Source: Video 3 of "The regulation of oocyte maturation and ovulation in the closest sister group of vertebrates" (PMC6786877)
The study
The authors isolate ovarian follicles from the ascidian Ciona intestinalis Type A (Ciona robusta), culture them in artificial seawater, and test whether a vasopressin-family neuropeptide (CiVP) and candidate signalling molecules play a part in oocyte maturation and ovulation. A follicle consists of an oocyte, test cells and follicular cells, with an outer follicular cell layer. The oocyte nucleus is called the germinal vesicle.

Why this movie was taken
It compares isolated late stage II (pre-maturation) follicles, left without peptide (control) and right with 5 µM CiVP (labelled Ci-VP). The two readouts are the state of the germinal vesicle (maturation) and of the outer follicular cell layer (ovulation). Stereomicroscope colour images on a dark background, with no fluorescent marker; one image every 5 min during a 24 h incubation at 20 °C. No scale bar or clock is visible in the frames supplied; late stage II follicles average about 192 µm across. Title text appears on the opening frame.

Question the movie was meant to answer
Does the appearance of the germinal vesicle or the outer follicular cell layer change over 24 h, and does it differ between the two follicles?

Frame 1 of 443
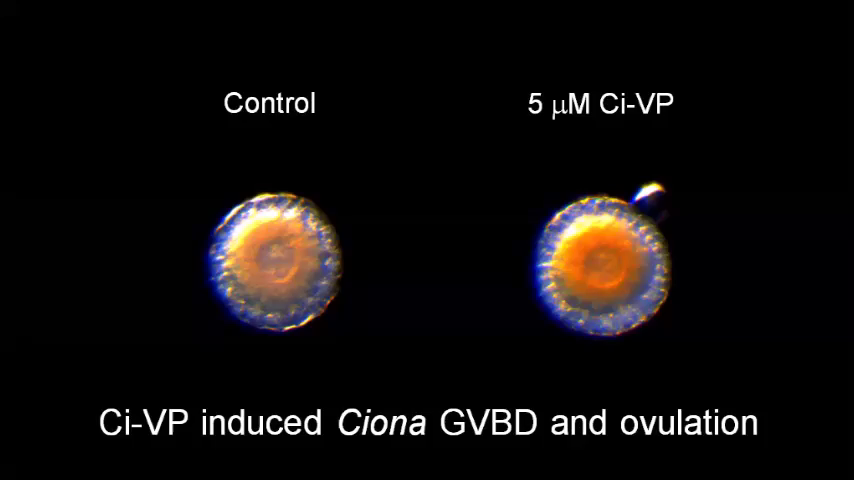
Each follicle holds an oocyte paused in prophase of meiosis I, with its chromosomes still enclosed in the large nucleus, the germinal vesicle. The oocyte is wrapped by small test cells, an acellular vitelline coat and inner follicular cells, with a thin outer follicular layer sealing the package. In animal oocytes generally, maturation begins when maturation-promoting factor (Cdk1-cyclin B) becomes active and the nuclear envelope is dismantled (germinal vesicle breakdown, GVBD). Ovulation is a separate job, in which the outer layer must open and release the oocyte with its inner follicular cells, probably with help from matrix-degrading proteases. Other work reports the CiVP receptor gene in the oocyte (PMC8149874), so the peptide probably acts there first. The experiment asks whether it can trigger both steps in an isolated follicle without the rest of the ovary.

At the start both follicles are still immature and unovulated. Each oocyte keeps a germinal vesicle, seen as a round, sharply rimmed disc in the dense, yolky cytoplasm, and a broad translucent coat of follicular cells surrounds it inside a smooth, continuous outer boundary. The two are closely matched, so later differences can be compared with this state. The bright fragment attached to the treated follicle is probably leftover ovarian tissue; it is not evidence of ovulation.

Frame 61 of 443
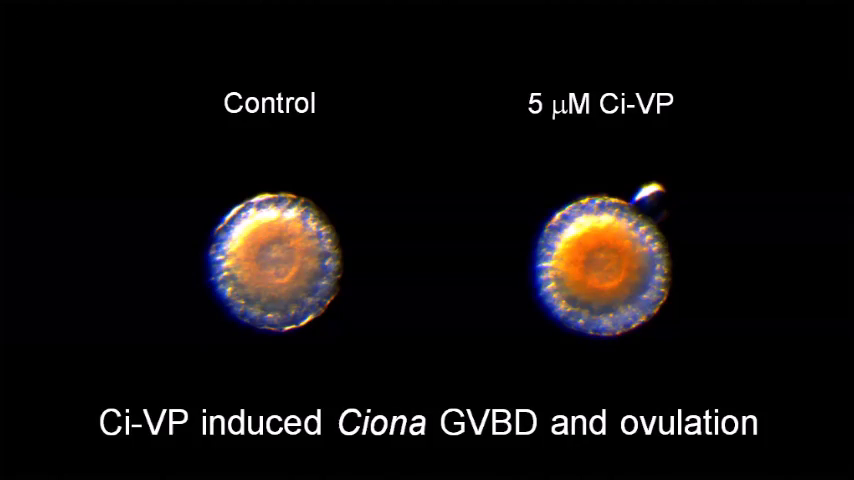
Neither follicle has visibly moved toward maturation or ovulation. Both oocytes keep a sharply rimmed germinal vesicle, so they still look arrested in prophase I, and the outer follicular layer remains a closed, smooth boundary around each one.

This stillness should not be read as a measured delay in the response to CiVP. Even the fine texture of the follicular cells is unchanged while the title stays up, and 24 h at 5 min intervals needs only about 289 images, fewer than the movie's 443 frames. The opening image is therefore probably being held, with little or no incubation time passing. If time is in fact running, the peptide's early work, such as receptor signalling and the build-up to Cdk1-cyclin B activation, could be under way without altering the nucleus or the outer layer, and this view would not reveal it.

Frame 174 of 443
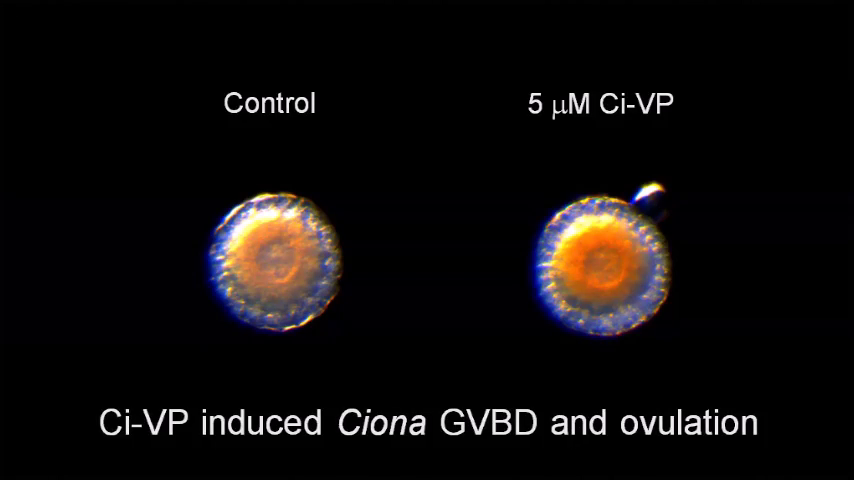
Both oocytes still look arrested in prophase I and unovulated. Each germinal vesicle keeps its rim, including the same bright arc along the control's nuclear edge, and each outer follicular layer stays closed around its oocyte. Even the individual highlights among the follicular cells are unchanged. Living follicles would be expected to show at least slight shifts over the roughly nine hours that 113 images at 5 min intervals would represent, which strengthens the earlier suspicion that the opening image is being held.

This interval therefore says nothing about how long CiVP takes to act, or whether the control can hold its arrest unaided. The title is only starting to dim, and about 269 frames remain, close to the number needed for a 24 h series, so most of the incubation probably still lies ahead. The matched, intact follicles remain the baseline for judging both germinal vesicle breakdown and opening of the outer layer.

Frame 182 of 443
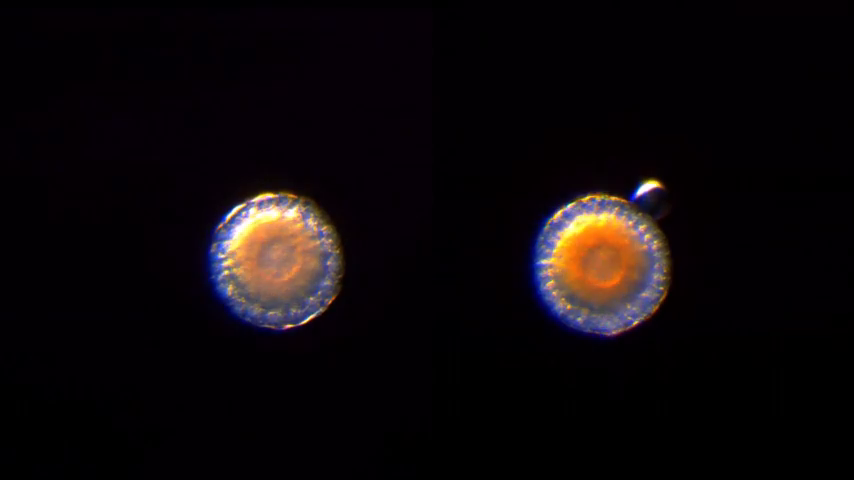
Both oocytes remain in prophase arrest inside closed follicles, but the living material has begun to shift slightly, so the incubation now seems to be running. Fine texture among the follicular cells has changed, and the control's bright nuclear arc has softened. In the CiVP follicle the germinal vesicle looks smoother inside, yet its rim is still a complete ring. That is not germinal vesicle breakdown, in which the rim would be lost, and a small focus change or settling of the follicle could explain it. Neither outer follicular layer has opened or drawn back.

If playback is one image per frame, at most about 40 min separates these views. CiVP has therefore produced no visible maturation or ovulation yet. Receptor signalling toward Cdk1-cyclin B activation could already be under way in the treated follicle, but it cannot be seen here.

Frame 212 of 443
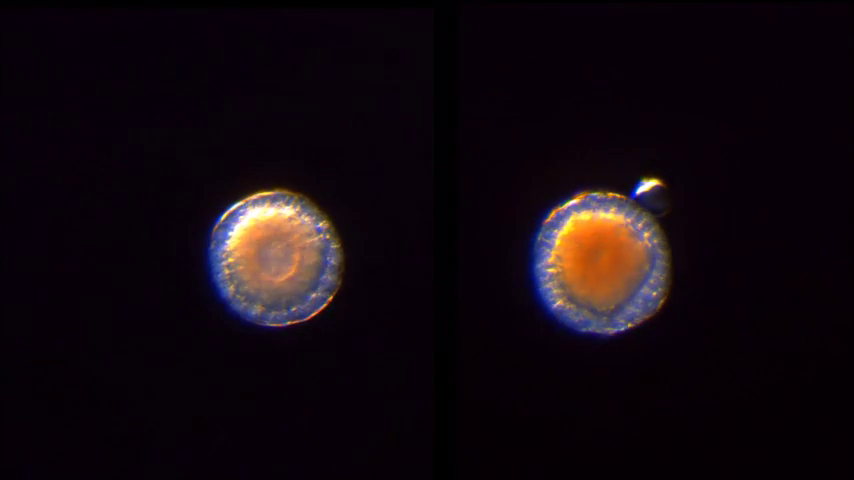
The CiVP-treated oocyte has now undergone germinal vesicle breakdown, leaving prophase arrest and resuming meiosis, while the control holds its arrest with its germinal vesicle rim still visible. The treated nucleus keeps its rim for about the first half of the interval, then blurs and disappears over roughly ten frames, or about 50 min if each frame is one 5 min image. Defocus is an unlikely explanation because the oocyte's own edge becomes sharper as the nuclear rim goes. Such a quick loss after a quiet lag fits switch-like Cdk1-cyclin B activation, which in other oocytes disassembles the lamina and envelope and mixes nuclear contents with cytoplasm.

As the nucleus fades, the treated oocyte also turns from round to angular, with a clearer boundary against its coat on the side away from the attached fragment. Its actomyosin cortex is probably being remodelled. The outer follicular layer stays closed, so maturation has visibly preceded ovulation.

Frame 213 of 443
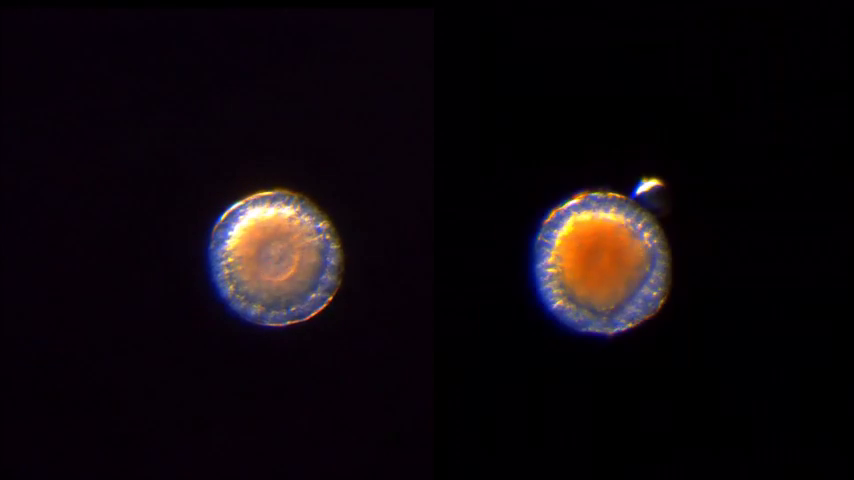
Neither follicle visibly changed over this single step, about 5 min if each frame is one image. The treated oocyte still shows no germinal vesicle rim, and its angular outline against the follicular coat is the same. Its nuclear breakdown therefore was not a one-image flicker, although one more frame is only a brief test of that. The control keeps its rimmed germinal vesicle and so still appears arrested in prophase I.

The outer follicular layer remains closed around both oocytes, so the treated follicle is maturing but has not ovulated. After germinal vesicle breakdown, oocytes generally condense their chromosomes and assemble the first meiotic spindle. That is probably under way here, but it cannot be resolved through the yolky cytoplasm. Any proteolytic weakening of the outer layer would also be hidden until the layer opens. The slight darkening around the treated follicle is a background change, not a tissue response.

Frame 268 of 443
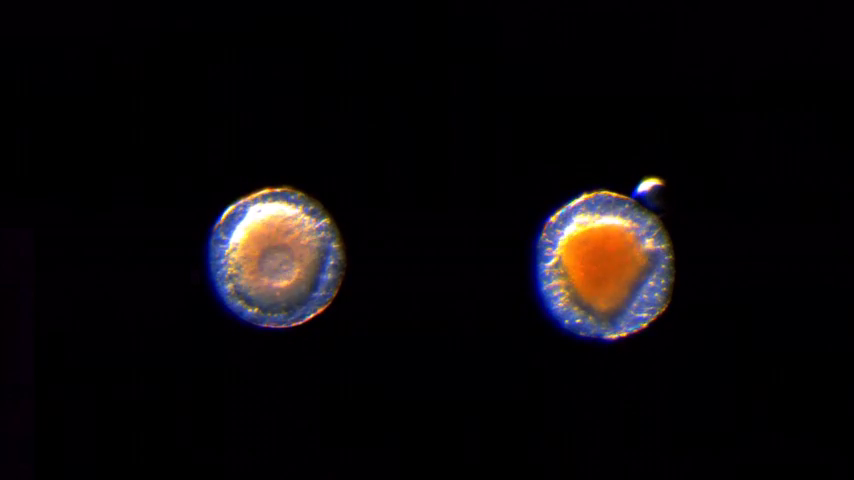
The treated oocyte keeps reshaping after germinal vesicle breakdown, but it has not ovulated. No nuclear rim has returned over 55 frames, about 4.6 h at one image per frame, which supports true breakdown and resumed meiosis. The oocyte goes gradually from a rounded angular outline to a wedge, with two flattened sides meeting at a blunt point and a dark band between it and its coat there. Its projected area falls by only about 4%, so this is mainly a change of shape, probably from uneven squeezing by the coat or cortical actomyosin tension, and not marked shrinkage.

A dark band also becomes clearer around part of the control oocyte, which stays round and immature. Some separation from the coat, or its visibility, therefore does not depend on maturation; the wedge does distinguish the treated oocyte. The treated follicle has also lengthened slightly toward the blunt point.

The outer follicular layer stays closed, so hours separate visible maturation from any ovulation, consistent with a slower, separate opening step. The control keeps a clear germinal vesicle rim, so time in culture alone has not released its prophase arrest.

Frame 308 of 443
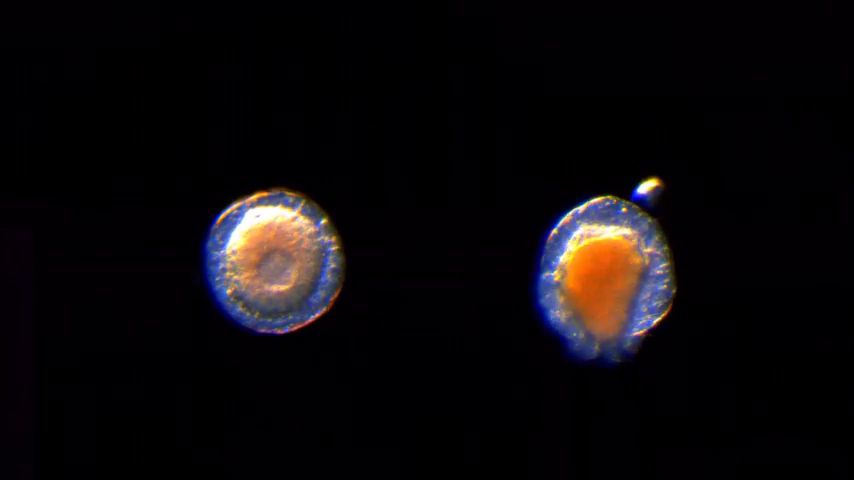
The CiVP-treated follicle has begun to ovulate. Its outer follicular layer gives way at the pole the oocyte's tip was already pointing to. A small translucent bulge pushes past the margin there from about frame 286, the bright rim is visibly broken by about frame 293, and lobes, probably inner follicular cells, then emerge while the oocyte stretches into the gap. The outline elsewhere stays smooth, so this is a local opening, and the oocyte is not yet free.

Opening starts roughly 7 h after germinal vesicle breakdown at one image per frame. Such a lag would suit protease production and gradual matrix weakening; work in Ciona links CiVP, through ERK, to a matrix metalloproteinase needed for ovulation (PMC8936170). Slow swelling alone is unlikely to open the layer: before the bulge appears both follicles have widened by a similar 2.5–3% since about frame 230, yet only the treated one gives way. Tension in the remaining layer probably squeezes the contents out once a weak spot forms.

The earlier wedge may therefore reflect early mechanical asymmetry toward this exit site. The control stays closed with its germinal vesicle rimmed.

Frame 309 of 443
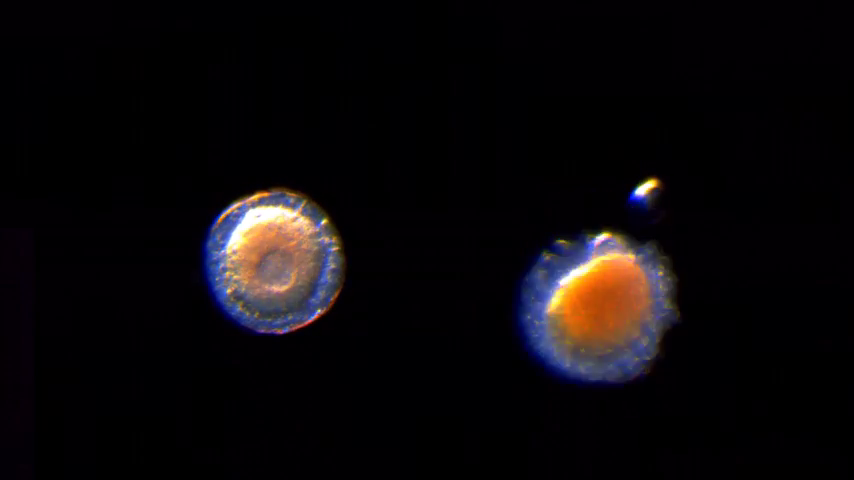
The CiVP-treated oocyte has now ovulated, escaping its outer follicular layer within one image step (about 5 min at one image per frame), after a slow opening over roughly 20 frames, a little under 2 h. The smooth outer boundary is gone. Much of the surface is now scalloped, as expected of exposed inner follicular cells, which still surround the oocyte. The whole complex has moved toward the opening, leaving the once-attached fragment behind. A small translucent cap remains on the trailing side, within the space the follicle occupied. It is probably the collapsed outer layer: in the study's other movies a ruptured layer also gathers into a small translucent clump behind the egg.

Slow local weakening followed by sudden release suggests that proteolysis, probably by the metalloproteinase, sets the timing, while stored tension or pressure drives the exit. The freed coat spreads wider and the oocyte loses its pointed tip, though it is still oval. That fits squeezing by its wrappings as the main source of the wedge.

The control keeps its germinal vesicle and closed outer layer.

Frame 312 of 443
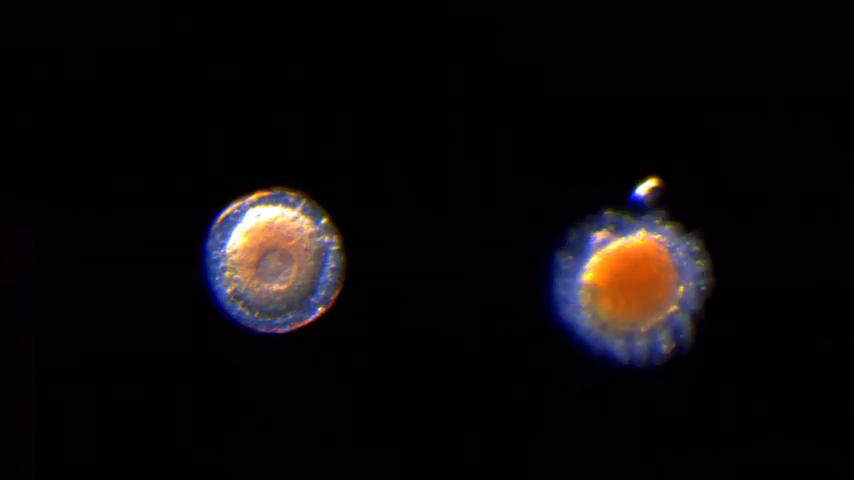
The freed CiVP-treated oocyte is relaxing into the form of an ovulated egg. Over three steps, about 15 min at one image each, the oocyte becomes rounder and the inner follicular cells on the side away from the fragment, compact at first, separate into radial, finger-like columns. With the outer layer no longer pressing on them, they probably splay by elastic recoil, though active elongation could contribute. Elsewhere, spawned Ciona eggs carry similar projecting follicular cells, which aid flotation and sperm interaction.

The rounding supports squeezing as the cause of the earlier wedge. The complex also drifts back toward the fragment, which stays put, consistent with release from its wrapping; water movement or the spreading coat could move it. The small cap has hardly moved either, while the oocyte and coat have slid across it. It is therefore not carried by the egg, which favours collapsed outer layer over displaced follicular cells.

No germinal vesicle reappears. Ascidian eggs normally wait at metaphase I for fertilization (PMC9917126), but the spindle is invisible here. The control remains rimmed and enclosed.

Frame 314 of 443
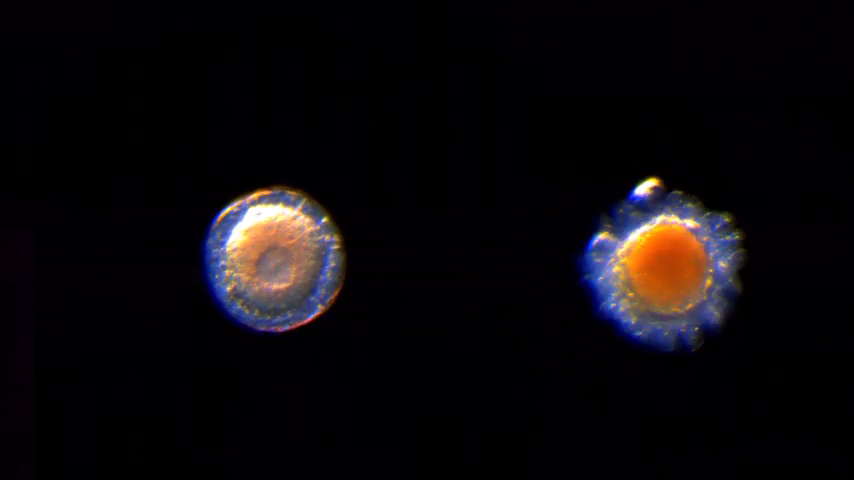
The ovulated oocyte now sits as a rounder, more compact sphere inside a ring of small bright granules, with a dark crescent outside part of the ring. The granules are probably test cells in the perivitelline space, and the crescent may mark the vitelline coat. In Ciona, test cells leave the oocyte surface late in follicle growth and form a single layer between oocyte and vitelline coat (PMC10570924). However, the complex shifts sideways and seems to roll, mostly in the first of the two steps, and comes into sharper focus. The oocyte's smaller profile could therefore be a new viewing angle rather than true shrinkage.

The inner follicular cells now form separate lobes around nearly the whole margin, extending the loosening seen earlier on one side, though rolling may have exposed some of them. The small cap now appears at the coat's outer edge because the egg has moved about a quarter of a follicle diameter past it while the cap stayed in place. That again fits outer follicular layer left behind at the rupture site, possibly stuck to the dish.

The control remains rimmed and enclosed.

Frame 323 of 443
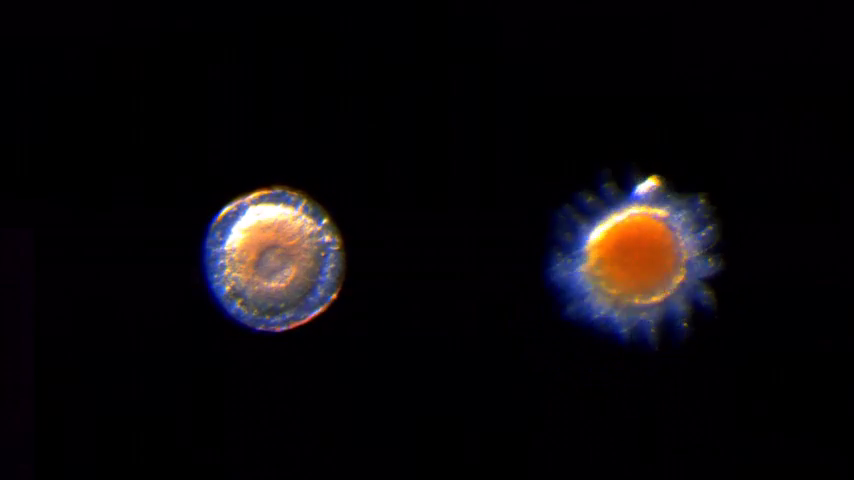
The inner follicular cells are changing from packed lobes to tapered rays around the freed oocyte. Over nine steps, about 45 min at one image each, they lengthen and separate progressively, widening the coat by roughly a tenth. Elastic splaying from lost confinement should be fast, so this continued extension points more to active elongation or swelling of these cells. Spawned Ciona eggs normally carry such a crown.

The oocyte stays round, but its profile grows to nearly fill the granule ring, which merges into a thin, smoother line. The complex moves again, mostly after frame 320, so focus or viewing angle is more likely than a real change in oocyte size or perivitelline space.

Two pieces of tissue stay fixed as the egg slides past them. The bright body now overlapping the coat's edge is the fragment once attached to the follicle, still where it was before ovulation. The translucent cap, probably collapsed outer layer, also holds its place until the moving egg covers it at frame 321. Neither is carried by the egg, so it has separated fully from both.

The control keeps its germinal vesicle and closed outer layer.

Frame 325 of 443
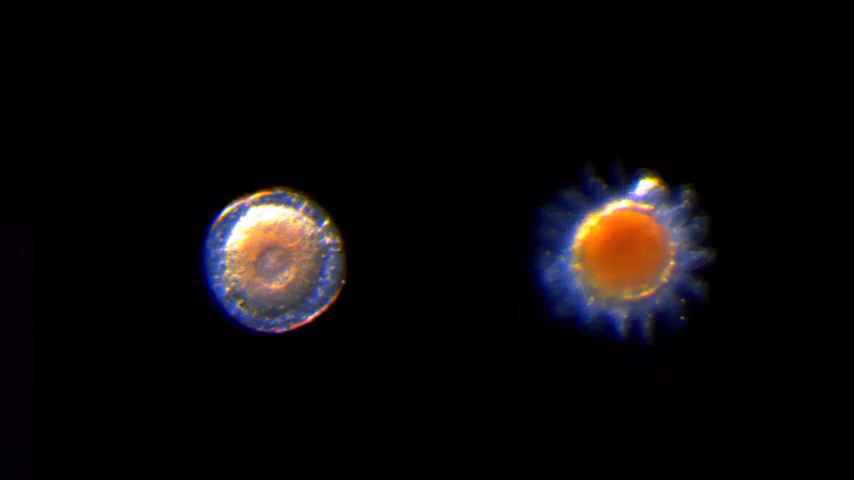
The ovulated oocyte keeps its spawned-egg form, and little develops over these two steps, about 10 min at one image each. The inner follicular cells still radiate as tapered rays, and the crown is hardly wider than before, but the interval is too short to tell slow elongation from none. The oocyte stays round without a germinal vesicle.

The freed complex continues to glide while the fragment left from the ovary stays almost in place, and the oocyte edge comes nearer to it. The egg still covers the site where the outer layer was left, so that tissue cannot be followed here. The drift is probably passive, from water movement or settling, although spreading rays could also shift the egg against the dish. The presumed test-cell layer looks beaded again along part of the oocyte margin, so its smoother look earlier was probably a matter of focus or angle.

The control remains enclosed with its germinal vesicle rimmed, still arrested.

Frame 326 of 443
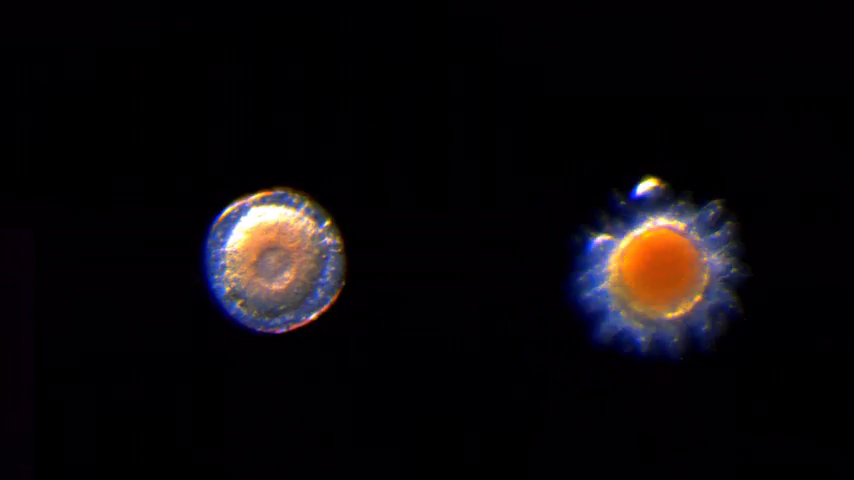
The ovulated oocyte keeps its spawned form but shifts abruptly, by roughly a quarter of the control follicle's width in one step, about 5 min at one image per frame. The egg has no propulsion of its own, so water movement or settling of the buoyant crown probably carries it. The follicular rays show a different pattern but span much the same width, which suggests that the complex also rolled.

The fragment stays in place while the crown moves away from it. The egg has also uncovered a translucent patch on the side it left, exactly where the cap lay before the egg slid over it. This is therefore the same stationary tissue, probably the collapsed outer follicular layer, and not follicular cells rolled into view.

The oocyte looks slightly smaller inside its granule-lined envelope, with a clearer gap along one side. Rolling or focus could explain this, so it is weak evidence for a widening perivitelline space. The control remains arrested and enclosed.

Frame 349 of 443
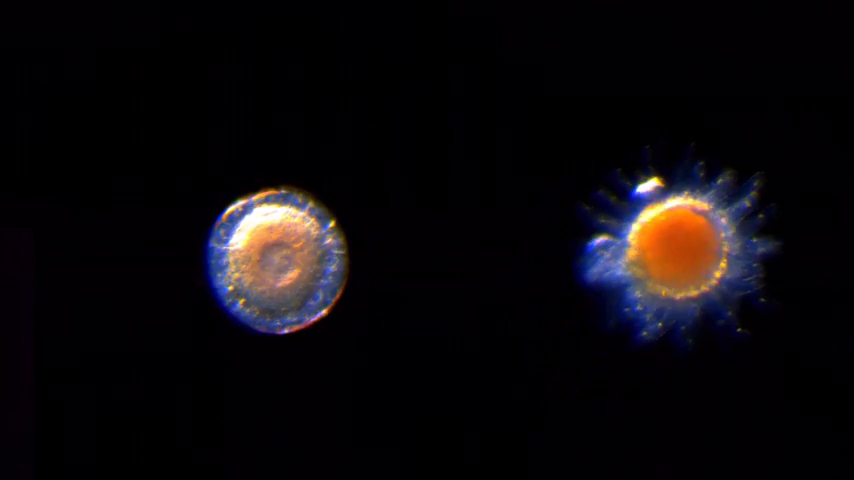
The inner follicular cells keep lengthening. Over about 1.9 h, at 5 min per frame, their blunt lobes become slender, separate spikes, and the longest reach about a tenth farther from the egg centre. The change is gradual and continues while the egg barely moves after about frame 334, so rolling cannot explain all of it. Slow vacuole swelling or cytoskeletal extension is more likely than recoil. Small bright granules near many tips suggest that cell contents are carried outward. In other work, elongated follicular cells help Ciona eggs float.

On one side the rays overlap the translucent patch, which stays in place to within a few percent of a follicle diameter as the egg shifts away early on. The dense look there is probably collapsed outer layer lying among the rays, not a bunch of crown cells; it may be stuck to the dish. The beaded ring of presumed test cells stays distinct from the oocyte along part of its margin, modestly supporting a perivitelline gap.

The control still keeps its germinal vesicle and closed outer layer.

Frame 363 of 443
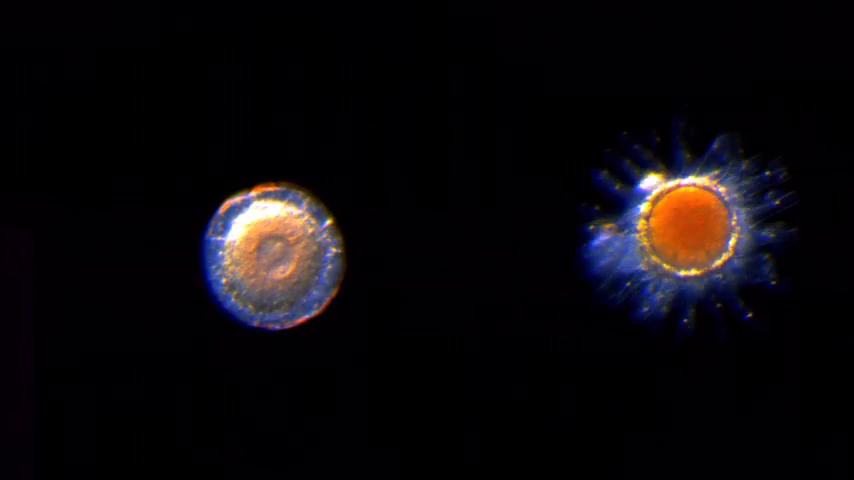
The ovulated oocyte now sits clearly apart from its granular envelope. A thin dark gap surrounds nearly all of it inside the beaded ring of presumed test cells, supporting a real perivitelline space beneath the vitelline coat. The gap sharpens together with the oocyte's edge by frame 351, then holds for about an hour at 5 min per frame. Refocusing or a small roll therefore probably revealed an existing space, and the oocyte's smaller profile is not evidence of fresh shrinkage.

The follicular rays look slimmer and more distinct, with granules still near many tips, while the crown widens only slightly after frame 351, so elongation has slowed. Fine rays now cross the stationary translucent patch, as expected if collapsed outer layer lies beside or under the crown. After about frame 360 the egg shifts until its envelope touches the fragment, which keeps its place, again suggesting passive movement.

The control's germinal vesicle remains sharply rimmed, so its arrest holds. Its nucleus and neighbouring surface granules shift slightly in the same direction and one arc of its outer margin looks more raised, which fits a small tilt; there is no opening.

